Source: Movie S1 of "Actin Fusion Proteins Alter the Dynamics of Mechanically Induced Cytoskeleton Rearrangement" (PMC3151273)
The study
The authors grow rat embryonic fibroblasts (REF52wt) on elastic, fibronectin-coated PDMS membranes, stretch them cyclically along one axis, and follow the actin cytoskeleton live. They compare cells transiently expressing one of two fluorescent actin labels, EGFP-Lifeact or EYFP-actin.

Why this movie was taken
It is the EGFP-Lifeact example. Lifeact is a 17-amino-acid yeast-derived peptide that binds F-actin, so the grey-scale signal reports filamentous actin, including stress fibers. Single panel. Stretch is along the x-axis (horizontal), 8% amplitude. The caption gives 4 stretches per second, but the opening title card says 1 Hz; this disagreement is unresolved. Stretching was paused for each image, and z-stacks were taken with the substrate relaxed and projected. Cells initially lying nearly parallel to the stretch were deliberately selected. One image every 5 min over 100 min, with time printed at top left; the file opens with a title card that is not data. The card gives the scale bar as 25 µm.

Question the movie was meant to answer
Do the cell body and its actin stress fibers change in orientation or arrangement during cyclic stretch, and if so, how and when?

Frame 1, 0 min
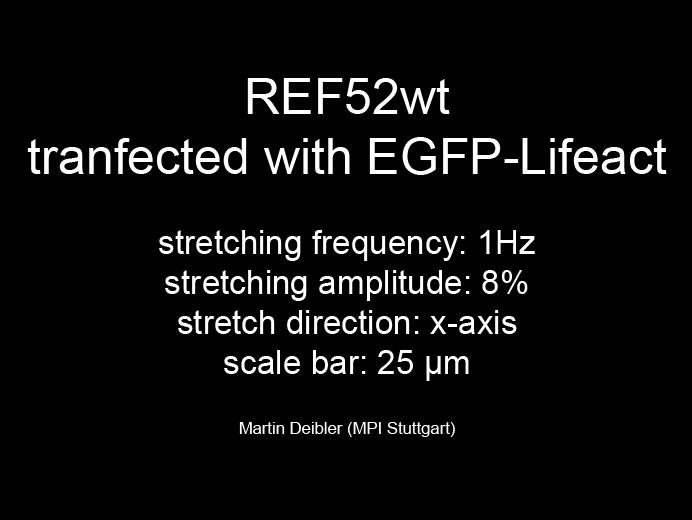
REF52 fibroblasts hold themselves on a fibronectin-coated membrane through integrin-based focal adhesions, and stress fibers run between these anchors: bundles of actin filaments crosslinked by α-actinin and put under tension by myosin II. Because the fibers are tied to the membrane at both ends, stretching the substrate strains them directly, most strongly when they lie along the stretch axis. At 8% uniaxial strain, a fiber parallel to the stretch is lengthened and released every cycle, while one lying nearly across it changes length far less. In other work, many adherent cells respond by turning their fibers and long axis away from the stretch, over minutes to hours and faster at higher frequency. That could come from rotation of existing fibers, or from disassembly of strained ones and assembly of new ones at less strained angles; the five-minute sampling may help to separate these. Lifeact reports where F-actin is bundled, but not its tension or myosin activity.

The cell's state cannot be judged yet, because this frame is only the title card and shows no cell. By selection, the cell should begin nearly parallel to the stretch, the most strained arrangement. The card gives 1 Hz against the caption's 4 per second, so the loading rate remains uncertain.

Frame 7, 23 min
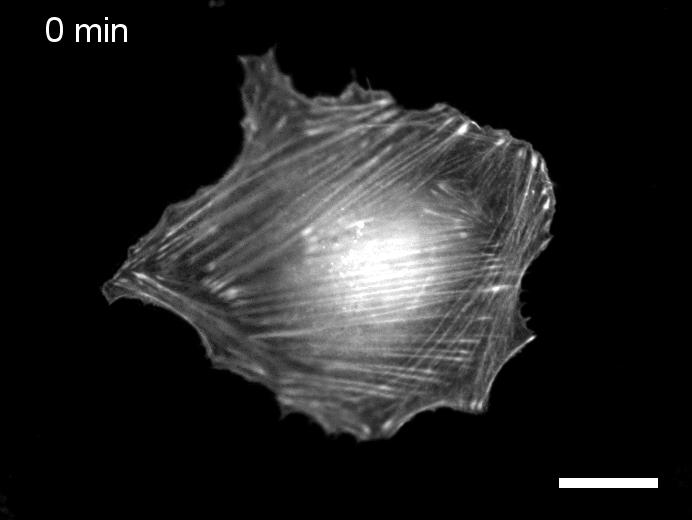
The fibroblast is at its starting state, since the frame's own clock reads 0 min, so this is the baseline and not a response. Lifeact shows a cell already loaded with stress fibers in several angular families. A dense set beneath and beside the nucleus runs almost along the stretch and should take nearly the full 8% each cycle. The upper flank carries oblique fibers at roughly 30–40°, which should be strained less. A thinner set at the blunt end and its lower corner already stands steeply across the axis, where length change should be small.

Many fibers end in bright, thickened tips, probably at focal adhesions, and the edge bows inward between pointed corners, as expected of a contractile cell pulling on discrete anchors. The bright centre is partly cell thickness in the projection. The body is only modestly elongated, so the selected alignment lies mainly in the central fibers. The steep set could serve as a template if these are replaced.

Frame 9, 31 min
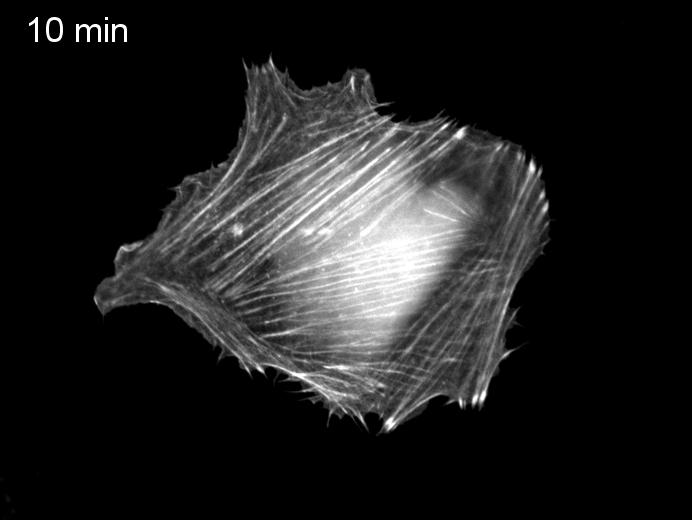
The cell is beginning to lose its most strained stress fibers while keeping those at safer angles, and its body has barely turned. Within 10 min by the frame's clock, the dense near-parallel set below the nucleus thins. At 5 min several of these fibers still cross toward the blunt end, but by 10 min mostly faint, slightly bowed remnants are left, and the steep set there stands out. The parallel fibers under the nucleus persist.

The anchors of the steep fibers at the lower corners hold their places, so this looks more like selective loss than rotation. Probably repeated lengthening and release breaks or slackens parallel bundles, letting them disassemble. Sharper focus than at 0 min exaggerates the apparent strengthening of the oblique fibers, so new assembly is not yet shown.

The lower margin also draws inward and bristles with fine spikes, probably retraction fibers left on fibronectin as adhesions give way, while the pointed end broadens into a small protrusion.

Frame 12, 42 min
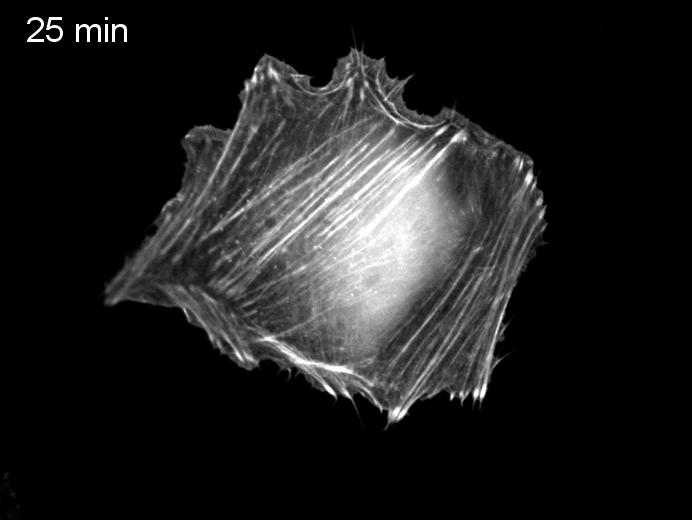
The cell now dismantles its remaining near-parallel stress fibers, including those under the nucleus that had survived at 10 min. They thin progressively and by 25 min are mostly faint traces. They fade largely in place, with at most a slight steepening of the survivors, so disassembly still explains the loss better than rotation of intact bundles. Repeated strain probably breaks or slackens them faster than myosin and crosslinkers can restore tension. The shallowest oblique fibers of the upper flank begin to go the same way, leaving steeper neighbors whose own angles hardly change.

Steep blunt-end fibers persist, although their lower anchors creep inward by about 1-3 µm. Assembly is now better supported: beside the nucleus, a short segment at about 45° becomes a long, thick fiber reaching an adhesion-like tip at the upper margin. At 20 and 25 min by the frame's clock, hair-thin, nearly perpendicular lines also show faintly between the nucleus and the lower margin, crossing the last near-parallel remnants. They may be the first fibers of a new set, but they are close to the limit of detection.

The margin remodels too. Curved bundles form between the upper corners, thin protrusions spread beyond them, and the pointed end narrows. One exception is a thick bundle condensing along the lower edge at a shallow angle to the stretch, probably shaped by edge tension. The body has scarcely turned.

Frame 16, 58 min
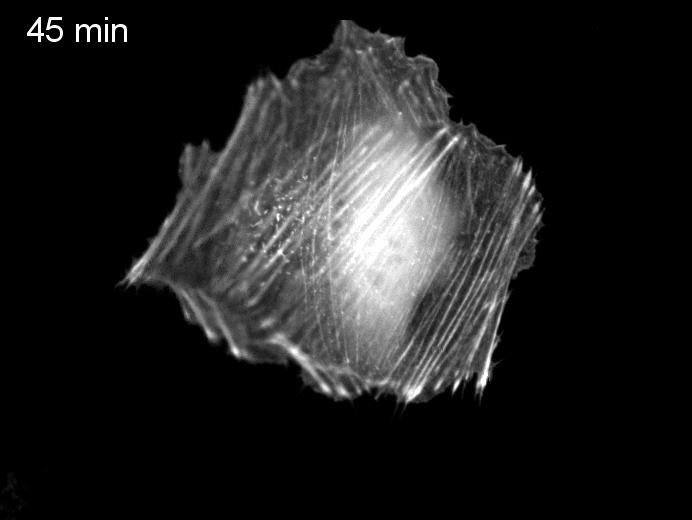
The cell's nearly perpendicular fibers become distinct while its shallower oblique fibers are lost. At 40 min by the frame's clock, thin fibers run between the upper protrusion and the lower margin, and at 45 min they are more numerous. They cross older bundles that are still oblique, so they form a separate set rather than rotated old fibers. Focus sits higher in the cell in these two images, since the flank fibers beneath blur as the thin ones sharpen. The new fibers therefore probably lie higher, and their sudden appearance does not date their assembly.

The oblique fibers were not safe either. Those at 30-40° are already sparse at 35 min, when focus on the flank is still sharp, and the flank's average angle rises from about 45° to 57° over the interval. Near the nucleus neighboring fibers hold their angle from image to image, so loss and replacement explain most of this, with some turning possible nearer the pointed end. Short rods and dots of F-actin stand out among these fibers from 35 min, possibly bundle remnants, though surface folds or actin-coated vesicles could look similar.

The concave upper edge fills with a broad protrusion, probably driven by branched actin, and its curved bundles vanish. The thick lower-edge bundle also dwindles. The pointed end retracts about 3 µm and the outline grows rounder, but the body has not clearly realigned.

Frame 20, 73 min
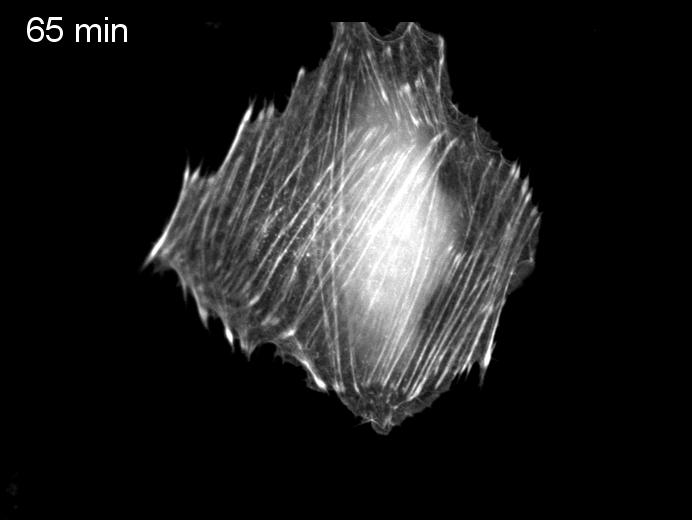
The cell body now joins the realignment, giving up length along the stretch and gaining it across. The pointed end retracts steadily by about 6 µm, while the upper protrusion extends out of view and, from 60 min by the frame's clock, the lower margin pushes out a new tapering lobe. The cell is now at least as long across the stretch as along it.

The near-perpendicular fibers thicken into continuous bundles joining these growing ends, probably as myosin tension matures them. By 65 min they are plain even with the flank fibers beneath in sharp focus, so this strengthening is real. More steep fibers appear over the nucleus. The oblique population keeps steepening by about 6-8°, yet individual fibers turn less than this, from almost nothing beside the nucleus to about 4° over it. Loss of shallower fibers and addition of steeper ones therefore still explain much of the shift, with a small part from rotation, probably as anchors move. The anchors at the lower blunt-end corner do slide inward by several micrometers.

On the pointed-end side, sharper images at 50-55 min show that many oblique bundles remain, now mostly at 50-60°. The rods and dots weaken, return at 60 min, then weaken again. They are strongest when focus sits high, so they probably lie in the upper part of the cell, and their link to fiber breakage remains uncertain.

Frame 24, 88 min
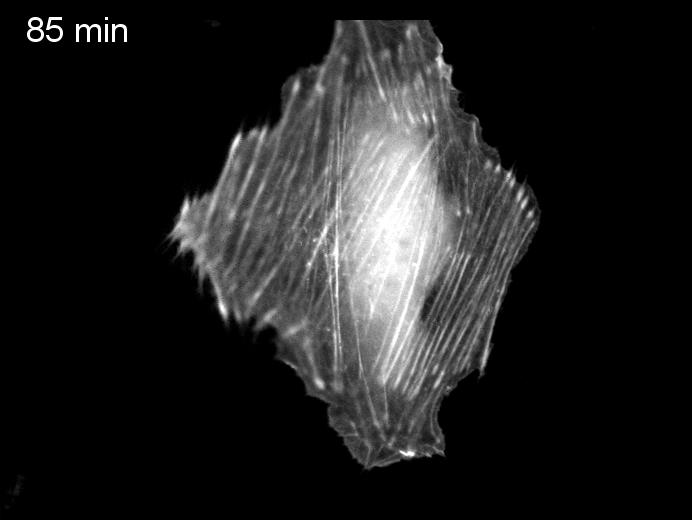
The fibroblast continues to lengthen across the stretch, with protrusion leading and stress fibers following. The lower lobe pushes out and broadens between 65 and 75 min by the frame's clock, carrying a fine actin mesh and, at 75 min, an intensely labelled edge, probably a ruffle of branched actin. Fibers at first stop near the old margin, but by 80-85 min thin bundles enter the lobe and converge toward its tip, so new adhesions there have probably begun to bear tension. Several bright anchors at the old margin barely move, so the lobe grew beyond them rather than dragging them outward.

The pointed end retracts further. Its strong edge bundle breaks up into a tuft of spikes, probably retraction fibers left as adhesions release.

Near-perpendicular bundles beside the nucleus draw into a compact, stronger strand, and the blunt-end flank keeps a regular steep array. Some oblique fibers at roughly 50-60° persist, so realignment remains incomplete. Softer focus on the pointed-end side prevents judging fiber loss there.

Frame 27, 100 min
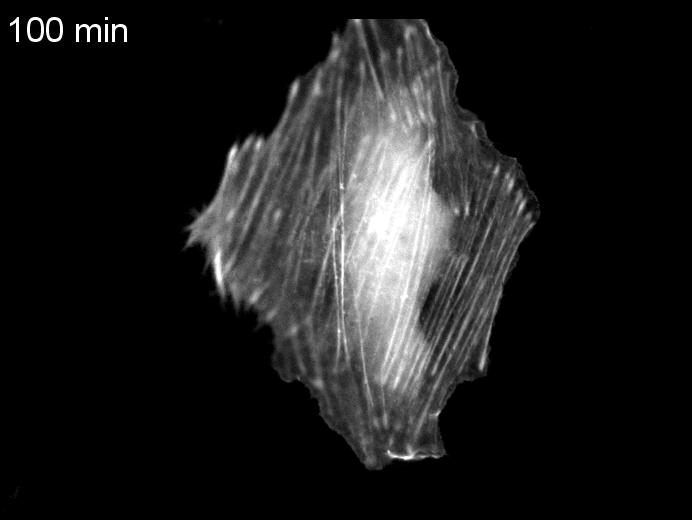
The fibroblast now consolidates its new axis more than it extends it. The lower lobe makes no lasting advance: a spike reaches about 3 µm further at 95 min on the frame's clock and is gone at 100 min. Its concave side fills into a smoother taper, and by 95 min it carries longer fibers converging on its tip, probably as adhesions there mature. Its actin-rich edge dims and returns, suggesting ruffling.

Beside the nucleus, a short oblique bundle at about 60° lengthens into a curved fiber running toward the lower margin, and by 100 min it stands steeper and close to the near-perpendicular strand. Fibers nearby also turn slightly together, by about 3°, which supports some late rotation, although five-minute sampling cannot exclude replacement. Fibers over the nucleus also steepen, and the pointed end retracts slightly. Flank fading at 100 min is mostly softer focus.

Overall, this cell first lost near-parallel fibers largely in place, then built up steep ones, then lengthened across the stretch. Over 90% of fibers now stand at 60-90°. That need not be incomplete: a stretched membrane narrows sideways, and the direction of no length change lay at 62-69° in other chambers, where fibroblast fibers settled from there to 90° [PMC3241701]. The angle for this membrane is unknown. Without an unstretched control here, stretch as the cause remains an inference.

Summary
The fibroblast's stress fibers are contractile actin bundles anchored to the membrane, so cyclic stretch strains them according to their angle. At 0 min on the frame's clock, the cell carried near-parallel, oblique and steep fibers. By 10 min the near-parallel set below the nucleus had thinned. By 25 min those under the nucleus were mostly faint, having faded largely in place, and fibers within 15° of the stretch had fallen from about 37% to 4% of the total. The shallower oblique fibers followed between about 20 and 55 min. Thin, nearly perpendicular fibers were faintly suggested at 20-25 min, became distinct at 40-45 min across older oblique ones, and thickened by 65 min, probably as myosin tension matured them. The body followed: the pointed end retracted, the upper protrusion spread out of view, and a lower lobe emerged from 60 min and gained fibers by 80-85 min. The fiber population steepened steadily, but individual fibers turned much less, so loss and replacement did most of the work, with some rotation, mainly late. At 100 min over 90% of fibers stood at 60-90° and the cell was elongated across the stretch. Selective loss, new assembly and protrusion therefore overlapped, with fiber loss leading.

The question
Yes, both changed, but fibers changed before the body. Near-parallel fibers are sparse by 25 min while the outline has scarcely turned; near-perpendicular fibers are clear at 45 min, though a higher focus then helps to reveal them; the cell is at least as long across the stretch as along it by 65 min, and clearly elongated across it at 100 min. Fiber realignment ahead of cell shape was also found in other fibroblasts, over many hours at much slower stretch [PMC3241701]. The movie answers whether and when clearly for this cell, and how only partly. Loss in place and fibers crossing older ones favor disassembly and new assembly, but five-minute sampling cannot exclude some rotation, especially late. In the companion movie, an EYFP-actin cell under the same stated stretch kept about 85-90% of its fibers within 45° of the stretch for 100 min, so the response differs with the label or the cell. Lifeact itself can alter stress-fiber dynamics in a dose-dependent way [PMC6397297]. One cell, no unstretched control and an unresolved frequency leave stretch as the probable cause, not a demonstrated one.

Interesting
1. Short F-actin rods and dots stand out among oblique fibers from about 35 min, are prominent at 45 min, and later weaken. They are clearest when focus sits high, so their comings and goings may partly be focus. They could be fiber fragments, actin-coated vesicles or dorsal folds. Low confidence in any origin. Faster 3D imaging with α-actinin, zyxin and endocytic markers would help.

2. The first near-perpendicular fibers cross oblique ones and sharpen when the flank fibers blur, so they may form on the dorsal side, partly shielded from substrate strain. The crossing is clear; the height is likely but not measured. Their true start could precede 40 min. Unprojected z-stacks with paxillin would locate the fibers and their anchors.

3. The blunt end keeps its steep array, which settles at about 64-68° in its lower half by 35 min, close to zero-strain angles measured in other chambers [PMC3241701], while the pointed end retracts. Its anchors are not fixed: those at the lower corner slide inward about 9 µm between 10 and 75 min and then stop. Steep fibers present beforehand may bias where the cell withdraws. The persistence is fairly certain, the causal role speculative. Mapping membrane strain in both directions, and laser-cutting this array or patterning cells with different starting fiber angles, would test it.

